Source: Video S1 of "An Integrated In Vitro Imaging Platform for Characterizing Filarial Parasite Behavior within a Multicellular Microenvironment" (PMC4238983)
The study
The authors build an automated microscope platform that follows single infective third-stage (L3) larvae of the parasitic nematode Brugia malayi in a PDMS chamber. They measure speed, thrashing, time spent in each region and persistence, with or without human lymphatic endothelial cells or dermal fibroblasts, and with the drug tetramisole.

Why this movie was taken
It is an example of the two-second clip recorded in each imaging cycle and used by the tracking and quantification algorithms. One worm is placed in each lane (30 × 3 mm); the PDMS carries fine grooves from the machined mold. Halogen illumination, no fluorescent marker, 2.5× objective with 0.5× camera adapter, 640 × 480 pixels, single panel. Acquired at 15 frames/s (about 66 ms per frame, 31 frames, about 2 s); no clock or scale bar. The caption does not state the treatment or cells; a figure legend citing this clip with the two tetramisole clips suggests the drug-free control, but this is unsure.

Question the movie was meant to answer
How do the worm's position and body shape change, if at all, from frame to frame within one two-second imaging cycle?

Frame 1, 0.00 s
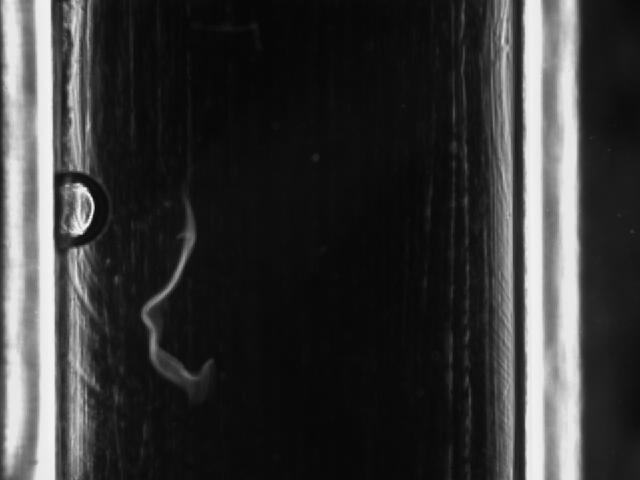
A single infective third-stage larva of Brugia malayi lies free in fluid in its lane, and it is already bending vigorously. The L3 is the stage a mosquito delivers to human skin, from where it migrates to the lymphatics. Like other nematodes, it moves with longitudinal muscles only: dorsal and ventral bands contract in alternation against a pressurised body cavity and an elastic cuticle. Motor neurons excite one side with acetylcholine while, in better-studied nematodes, GABA relaxes the other. Tetramisole opens the muscle's nicotinic acetylcholine receptors and causes sustained contraction and paralysis, so body movement reports neuromuscular function. This clip, possibly the drug-free control, samples two seconds of that movement.

The larva holds several bends at once, with a sharp one at mid-body, so different stretches of muscle are probably contracting on opposite sides. Against the 3 mm lane its body measures roughly 1.5 mm, as expected for an L3. The mid-body is crisp, but one end is smeared into a broad fan, because it swept sideways during the exposure; this is fast motion, not a thicker body. The larva is therefore alive and not paralysed. Head and tail cannot be told apart here, and one frame cannot show whether this bending carries it anywhere.

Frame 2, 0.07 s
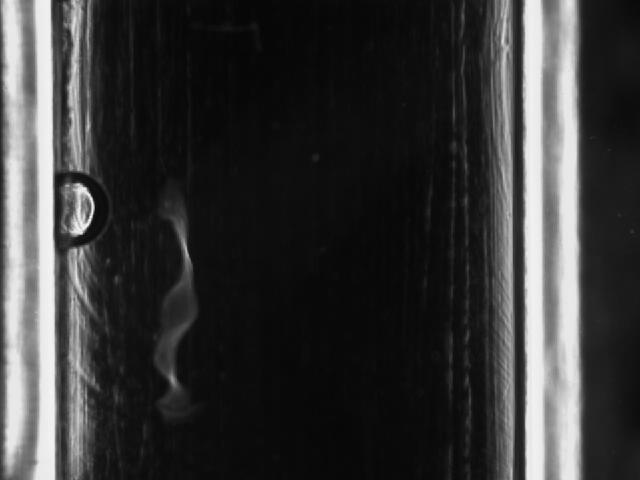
The larva undoes its sharp mid-body bend within a single frame, so it is thrashing its whole length, not just flicking one end. The mid-body, crisp a moment ago and probably near a turning point of its swing, now sweeps away from the near wall by about 0.1-0.3 mm, several body widths. The lower end swings back toward that wall, and the upper end also smears sideways. To unbend this fast, the muscle on the inside of the bend probably relaxes as the opposite band contracts, helped by recoil of the cuticle and internal pressure.

The body stays narrow and sharp at two places between the blurred stretches. These are points that hardly shift sideways during the exposure while the neighbouring segments swing around them. That fits alternating bends along the body, but one frame cannot separate a travelling wave from bends reversing in place. The larva extends somewhat along the lane as it straightens, with no clear net displacement.

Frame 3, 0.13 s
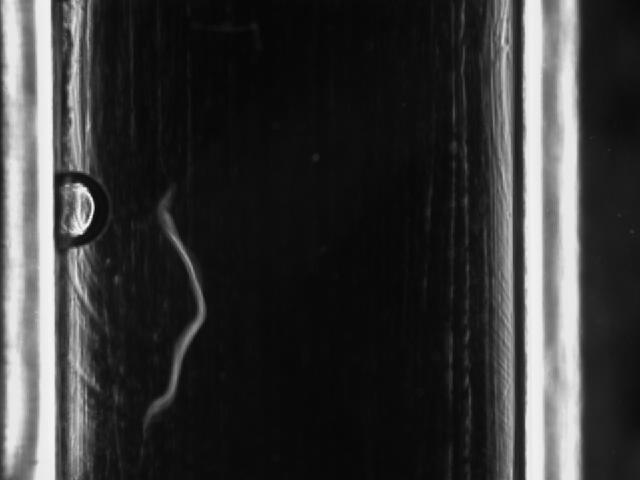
The larva has swung its mid-body into a bend of the opposite sense, and most of its body is now moving more slowly than it was a frame ago. The mid-body bulges away from the near wall, so the muscle on its near-wall side is probably shortened now. The upper end hooks the other way and shallower bends alternate toward the lower end, so muscle activity is still divided into opposing stretches. The lower end has moved further toward the near wall.

Most of the body is now crisp, with some blur left toward the ends. It still passes through almost the same two places that stayed sharp at 0.07 s, which favours bends reversing in place over a steadily travelling wave, although three frames cannot settle this. The mid-body took about two frames to cross from one bend to the other. The new bend is still shallow, so this stroke may not be over and gives no beat rate yet. The larva still shows no clear net displacement.

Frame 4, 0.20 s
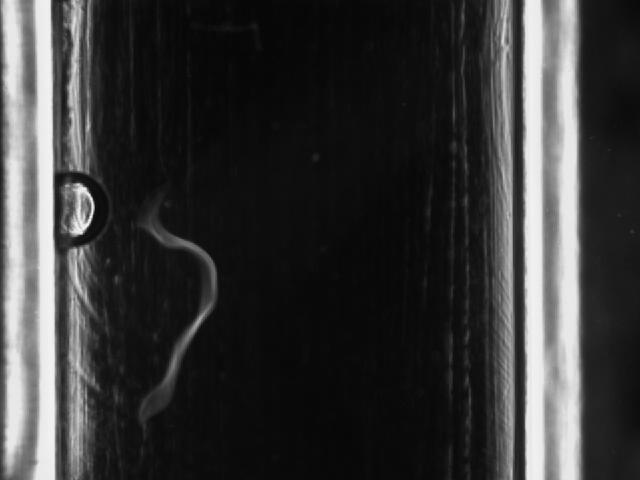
The larva deepens its mid-body bend instead of reversing it, so muscle on the near-wall side probably keeps shortening while the opposite band stretches. The bend also becomes rounder, and its crest shifts about 0.2 mm along the body toward the upper end, moving only about 0.1 mm further from the near wall. That could be a contraction wave passing toward the upper end as muscle there is recruited and muscle behind it relaxes, or one bend growing unevenly in place. The shift weakens my earlier preference for bends reversing in place.

The upper end swings toward the near wall and blurs, hooking more strongly the opposite way. The lower half loses its shallow bends and straightens, while its end smears into a fan. The body is therefore speeding up again at both ends, although the mid-body stroke has not yet turned back. The larva changes shape without clear net displacement.

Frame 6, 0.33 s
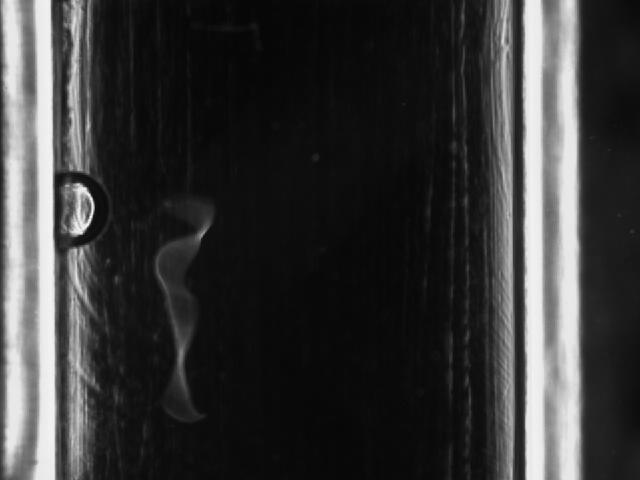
The larva reverses its mid-body bend, and the reversal begins in its upper half. At 0.27 s the upper end and upper mid-body smear sideways while the lower half stays crisp and bent, and the crest of the old bend slips about 0.1-0.15 mm toward the lower end. By 0.33 s the mid-body has swung back toward the near wall, the upper third bulges that way, the upper end hooks away, and the lower end is sweeping away from that wall. Muscle on the far side is therefore probably now shortening in the upper third, with the lower half recruited later.

The order, upper half first, could mean that bending passes from upper to lower end. However, the outward bend nearest the upper tip moves the other way, closing on that tip by about 0.1 mm, so the direction of any wave stays open and the wave toward the upper end suggested at 0.20 s is not ruled out. The upper half may simply have swung first. Head and tail remain unidentified. Mid-body bending returned to the near-wall side after roughly 0.3 s, tentatively about 3 beats per second, still without clear net displacement.

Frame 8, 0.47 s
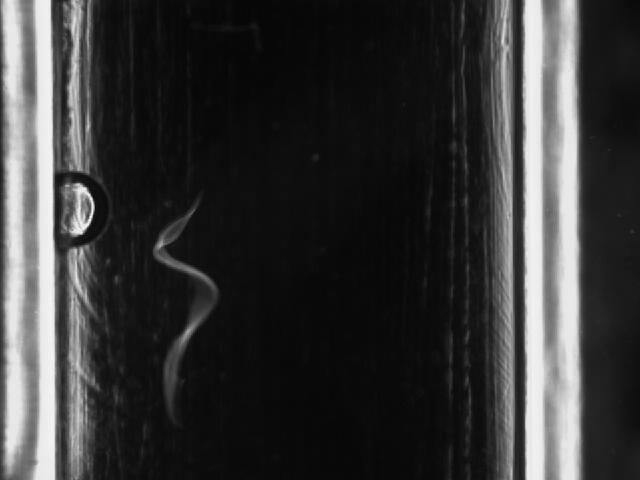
The larva returns its mid-body to a bend away from the near wall, while holding and sharpening the opposite bend in its upper third. At 0.40 s that upper bend is already tight and the mid-body is still smeared in mid-swing. By 0.47 s the mid-body has moved out by roughly 0.2-0.3 mm and is mostly crisp. Muscle on the near-wall side is therefore probably shortening at mid-body while far-side muscle stays shortened just above it. The upper end straightens, and the lower end swings back, with the lower quarter now bulging toward the near wall.

The upper bend creeps about 0.1 mm toward the upper tip as it sharpens, so this interval gives no support to a wave running from upper to lower end. A slow wave the other way would fit, and so would bends growing and reversing mostly in place. The mid-body's outward bend recurs about 0.27 s after 0.20 s, suggesting 3-4 beats per second. The larva still makes no clear net progress.

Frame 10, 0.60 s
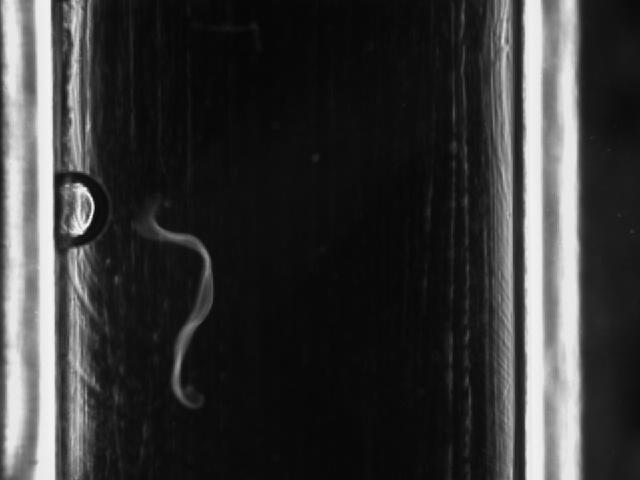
The larva keeps its mid-body bent away from the near wall while that bend spreads toward the upper end, and it curls its lower end into a hook. At 0.53 s the upper third is mid-sweep and smeared. By 0.60 s it has swung away from the near wall, the shoulder of the mid-body bend lies about 0.2-0.3 mm nearer the upper end, and the old opposite bend survives only close to that tip, which has swept toward the near wall. Near-wall muscle is therefore probably now shortening in the upper third too, while far-side muscle shortens in the lower quarter to form the hook.

Both the outward bend and the opposite bend above it have moved roughly 0.3 mm along the body toward the same tip, repeating the shift seen at 0.20 s. This favours bending that travels toward the upper end, although the direction may vary between strokes. Outward mid-body bends at 0.13-0.27 and 0.47-0.60 s fit about 3 beats per second, with no clear net progress.

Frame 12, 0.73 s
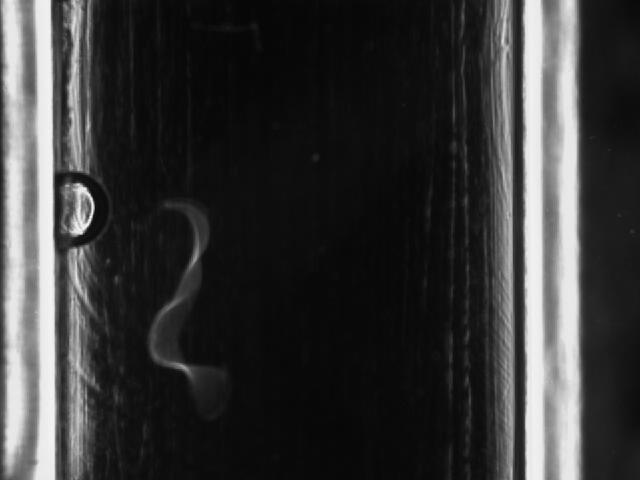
The larva now passes its bends toward the upper end, the clearest sign yet that its bending can travel along the body. At 0.67 s the upper third fans out in mid-swing while the mid-body stays bent away from the near wall, and the hook at the lower end opens. By 0.73 s that outward bend lies in the upper quarter, roughly 0.3-0.4 mm nearer the upper end. The bend below it has grown toward the near wall and moved the same way by about 0.2 mm, and a new opposite bend forms near the rapidly sweeping lower end.

Near-wall muscle is therefore probably shortening progressively closer to the upper end, with far-side muscle following behind. If this is forward swimming, the lower end would be the head, but nematodes can reverse their waves. Mid-body returns at about 0.33 and 0.73 s suggest about 2.5 beats per second, still without clear net displacement.

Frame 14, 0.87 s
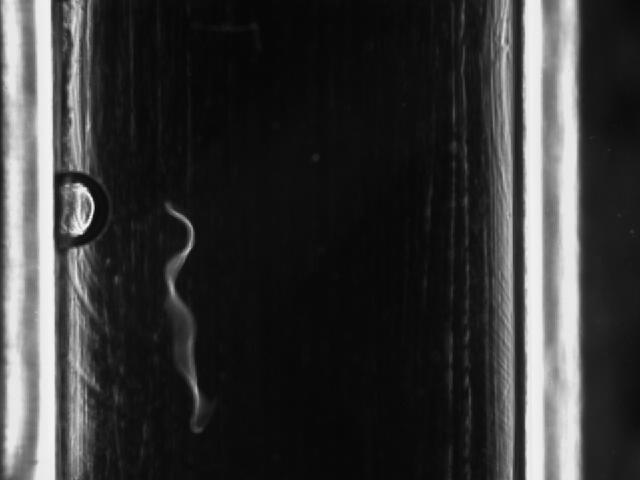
The larva gathers most of its body into one broad bend toward the near wall, then breaks it into several shallower alternating bends. By 0.80 s the outward bend near the upper end has unwound and that end has swung away from the near wall, while the lower-mid-body bend stays almost in place. Far-side muscle is probably still shortened there as near-wall muscle relaxes above.

By 0.87 s the main bend toward the near wall sits about 0.4-0.5 mm nearer the upper end, a new outward bend is forming as the mid-body sweeps away from the wall, and the lower end has swung round to point along the lane.

That shift could be the wave seen at 0.73 s continuing toward the upper end. But it is large for one frame, and the outward bend near that end vanished and re-formed within two frames. The broad bend may instead have been split by the new outward bend, so travel is uncertain for this stroke. The mid-body's outward swing returns about 0.3-0.4 s after the last, supporting 2.5-3 beats per second, still without clear net displacement.

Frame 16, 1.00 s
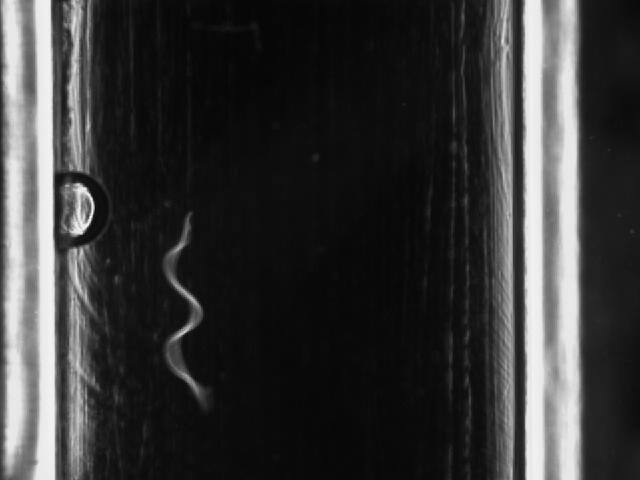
The larva develops a regular series of three alternating bends, mostly by deepening bends that already exist. At 0.93 s the upper third holds two tight opposing bends while the lower half is nearly straight. By 1.00 s the outward bend near the upper end has unwound, the mid-body bend has sharpened away from the near wall, and the faint bend below it has grown about 0.1 mm toward that wall. Muscle is therefore probably shortening on the near-wall side at mid-body and on the far side below it, while the upper end relaxes.

From 0.93 to 1.00 s the crests stay almost fixed along the lane, and sharp segments between blurred crests fit bends growing largely in place. Measured along the body, though, the crests creep about 0.05 mm toward the upper end, so a slow wave may be running beneath this growth.

The lower end draws in by about 0.1-0.15 mm and the upper end hardly at all, consistent with stronger bending rather than progress. The mid-body outward bend recurs about 0.4 s after 0.53-0.60 s, fitting roughly 2.5 beats per second.

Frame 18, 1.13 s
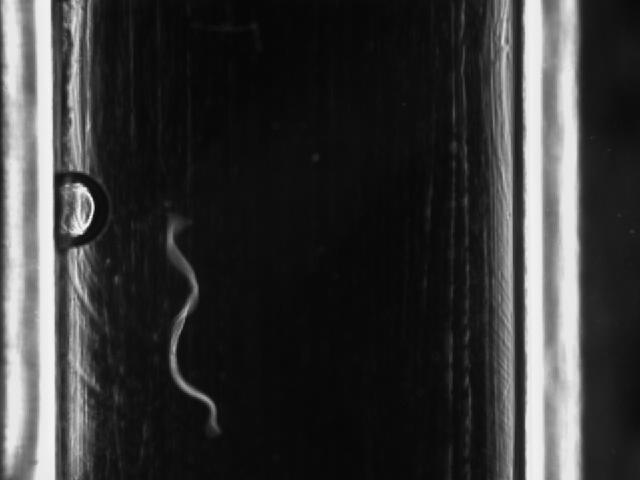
The larva again moves its bends toward the upper end, now as a linked series. By 1.07 s the mid-body crest holds its place while the lower near-wall bend deepens slightly and the upper end draws in. By 1.13 s the mid-body's outward crest and the near-wall bend above it lie about 0.15-0.2 mm nearer the upper end. The lower bend broadens, and a new outward bend forms near the lower tip. Near-wall muscle is probably now shortening there, while activity along the body shifts one segment upward.

The bends shift by even more relative to the body, about 0.25 mm, so straightening alone does not explain their movement, and this stroke is not bends growing in place. Such a wave would tend to push the larva lower end first, which makes that end a tentative head. The tips separate by about 0.15 mm as the bends loosen, mostly at the lower end, and the middle of the body shifts about 0.07-0.09 mm along the lane in that direction. This is the first displacement in the direction such a wave would push, though fluid drift cannot be excluded.

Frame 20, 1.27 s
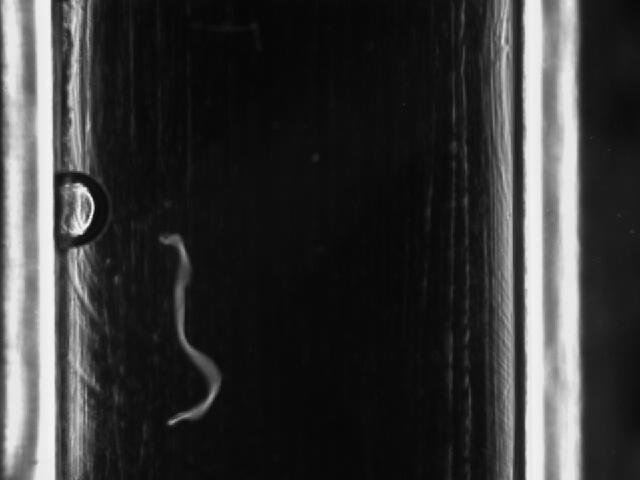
The larva carries the outward bend that formed at its lower tip at 1.13 s up into its body, so this bend can be followed from origin to travel. By 1.20 s the lower end whips toward the near wall and tightens the bend, while the stretch just above sweeps away from that wall. By 1.27 s the bend is broader and its crest has moved about 0.2 mm toward the upper end. The near-wall bend above flattens and shifts roughly 0.3 mm the same way, while the upper tip hooks toward the near wall.

Near-wall muscle is therefore probably being recruited progressively from the lower end, with opposite-side muscle relaxing ahead of it. The lower curl leads and the upper half changes mainly one frame later, strengthening the 1.13 s wave reading, though not for every stroke. The lower end remains only a tentative head. The upper tip draws in by about 0.1-0.15 mm while the lower tip gains no ground along the lane, so much of this is bending, yet the middle of the body moves about 0.05-0.07 mm further toward the lower end.

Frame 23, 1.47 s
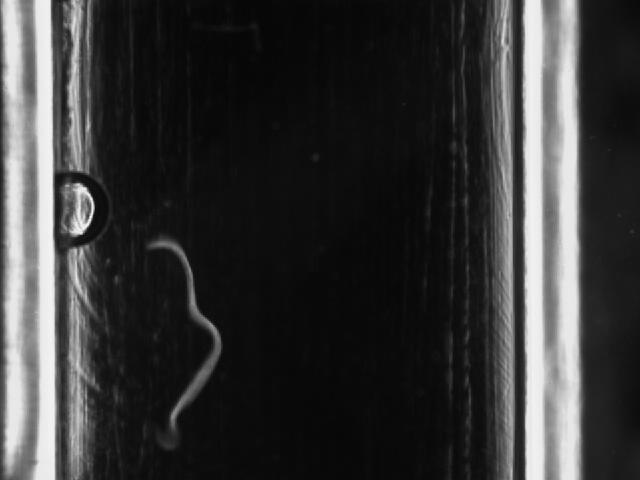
The larva keeps passing the outward bend born at its lower tip up its body, now over several consecutive frames, so this wave is no longer a two-frame inference. The crest advances steadily from 1.27 to 1.47 s, gaining about 0.2 mm (roughly 1 mm/s), while the stretch below it straightens. Near-wall muscle is therefore probably being recruited progressively upward and relaxing behind the crest. The lower tip, smeared and curling by 1.47 s, may be starting the next, opposite bend.

The upper end does not simply follow this wave. Its hook toward the near wall unwinds by 1.33 s, the tip fans out at 1.40 s, and a larger hook forms by 1.47 s as the mid-body moves about 0.1 mm away from that wall. Local contraction or passive whipping of the free end could explain this.

The lower tip gains about 0.1 mm along the lane and the upper tip follows only slightly. This fits lower-end-first swimming, but the lower end's straightening could account for it, so net progress remains unproven.

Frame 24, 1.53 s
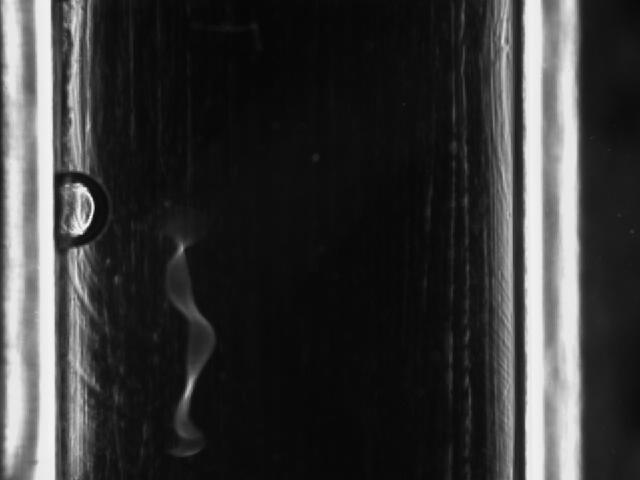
The larva opens its upper hook and swings most of its body at once, so fast, whole-body thrashing now overlies the orderly climbing wave of the last frames. Two stretches, the upper third and the mid-body, are each smeared across about 0.15 mm. Both lay at the outer edge of their smear at 1.47 s, so they are probably sweeping together toward the near wall, while the upper tip fans the other way, away from it. Narrow, sharper points between the smears mark where the body hardly moves sideways. Near-wall muscle is therefore probably relaxing in several segments together as the far-side band shortens, helped by elastic recoil.

The mid-body's outward crest gains only about 0.05 mm toward the upper end, so its wave has slowed or is being masked by this swing. The lowest stretch now bulges toward the near wall as its tip sweeps away, supporting the 1.47 s suggestion of a new, opposite bend there.

The upper end extends about 0.2 mm along the lane and the lower end slightly in the other direction, so the larva is unbending rather than clearly progressing.

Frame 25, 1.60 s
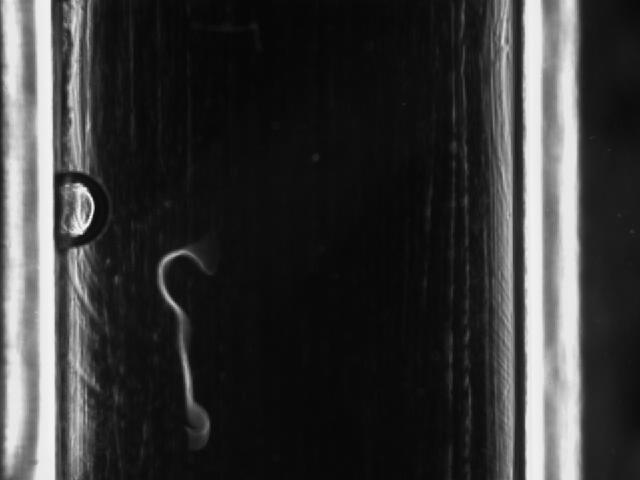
The larva coils its upper third into a hook while unbending its mid-body. The hook bulges toward the near wall, with the upper tip carried round toward the far wall, so far-side muscle is probably shortened there. The hook's crest stays level along the lane, so this bend grew mostly in place.

The mid-body's outward bend has flattened to a slight shoulder, but that shoulder lies about 0.1-0.15 mm nearer the upper end, so the wave followed since 1.13 s has weakened without clearly ending. Near-wall muscle has probably relaxed there in part. The upper third and mid-body both end on the near-wall side of the paths smeared at 1.53 s, completing their shared swing.

The lowest stretch reverses within one frame and now curls away from the near wall, still blurred. This new outward bend comes about 0.47 s after the 1.13 s one, roughly 2 beats per second at that end. The upper end draws in by about 0.2 mm and the lower end barely moves, consistent with coiling rather than progress.

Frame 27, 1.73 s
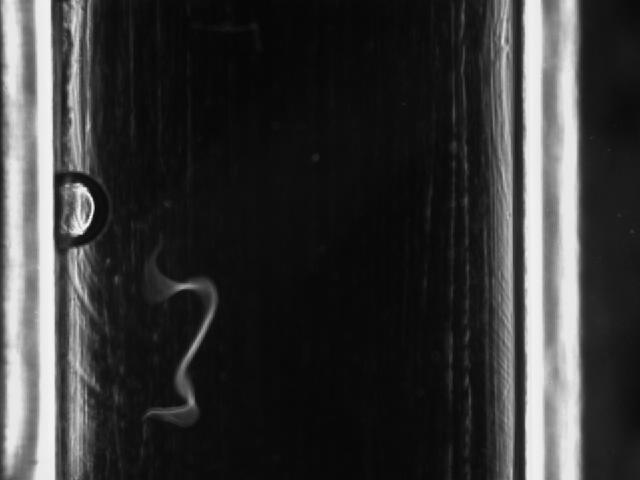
The larva unwinds its upper hook and builds a steep series of alternating bends, all of them moving toward the upper end. By 1.67 s its lowest stretch has closed into a crisp outward hook, while the stretch just below the upper hook is smeared, sweeping away from the near wall. By 1.73 s that stretch forms a tight outward bend, having swung roughly 0.2 mm, with an opposite bend in the lower third. The upper end is flung toward the near wall last.

Near-wall muscle is therefore probably shortening in the upper mid-body and lowest stretch, with far-side muscle shortening between them. The upper mid-body bend grows out of the slight outward shoulder left at 1.60 s and lies about 0.25 mm further up the body, so the wave born at the lower tip at 1.13 s has probably continued and strengthened again.

The lower hook and the opposite bend above it have also climbed, by roughly 0.15-0.2 mm along the body. The whole series thus behaves as one wave toward the upper end. The lower end draws in as the upper tip extends, so net progress cannot be judged from the tips here.

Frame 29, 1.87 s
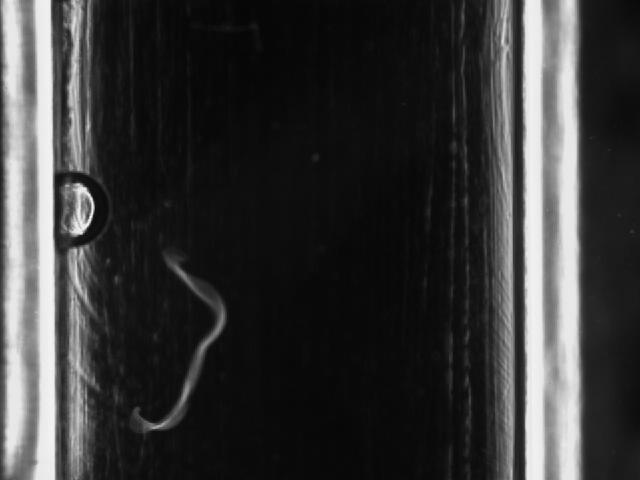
The larva gathers its alternating bends into one broad, loose arc opening toward the near wall. By 1.80 s the upper outward bend spreads to the end of the body, folding the upper tip over toward the near wall, while the lower near-wall bend flattens and the lower hook opens. Near-wall muscle is probably now shortened through most of the upper third, with far-side muscle relaxing below it.

By 1.87 s the upper end has unfolded and points along the lane again, leaving one outward crest in the upper mid-body. The lower end has curled afresh in the same sense as its hook at 1.60-1.67 s, with no clear opposite bend in between, so this extra curl interrupts the alternating rhythm at that end.

The lower near-wall bend shifts about 0.2 mm toward the upper end as it fades, fitting an upward wave, but the crest above it does not follow to 1.87 s. Although the tips swing about, the middle of the body moves about 0.06-0.07 mm along the lane toward the lower end, again the way an upward wave would push it, if fluid drift is small.

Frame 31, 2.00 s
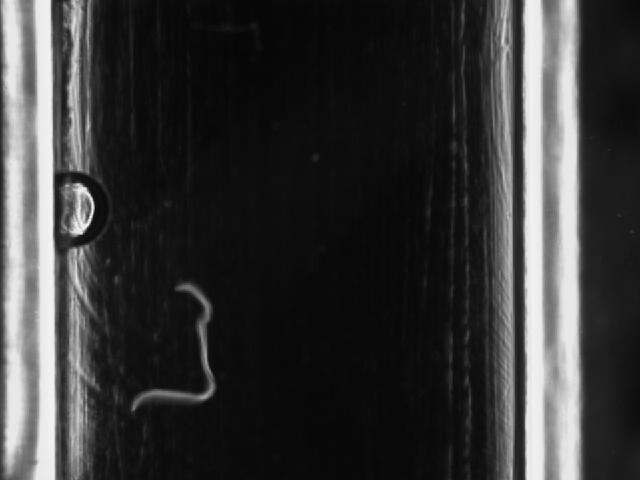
The larva drives the outward bend in its lower quarter up into its body and begins an opposite bend behind it, so the two-second clip ends with another lower-to-upper wave. At 1.93 s the lowest stretch and the lower mid-body are broadly smeared while the lower tip stays comparatively fixed. By 2.00 s the outward bend is a tight corner about 0.3 mm further from that tip along the body, and the tip turns the opposite way. The corner probably descends from the hook of 1.60-1.67 s, perhaps joined by the fresh curl of 1.87 s. Near-wall muscle is probably being recruited progressively upward, with far-side muscle beginning to shorten at the tip.

The upper outward bend also ends about 0.25 mm closer to the upper tip along the body, so the crest that had not followed by 1.87 s does so here. The upper tip curls over and draws in by roughly 0.2 mm while the lower end gains little, so most of this interval's change is folding. The whole body is crisp again, probably near a turning point. Across the clip, vigorous thrashing is combined with repeated upward waves, and the middle of the body has shifted about 0.3 mm along the lane, lower end first, almost all of it after 0.87 s; fluid drift could contribute.

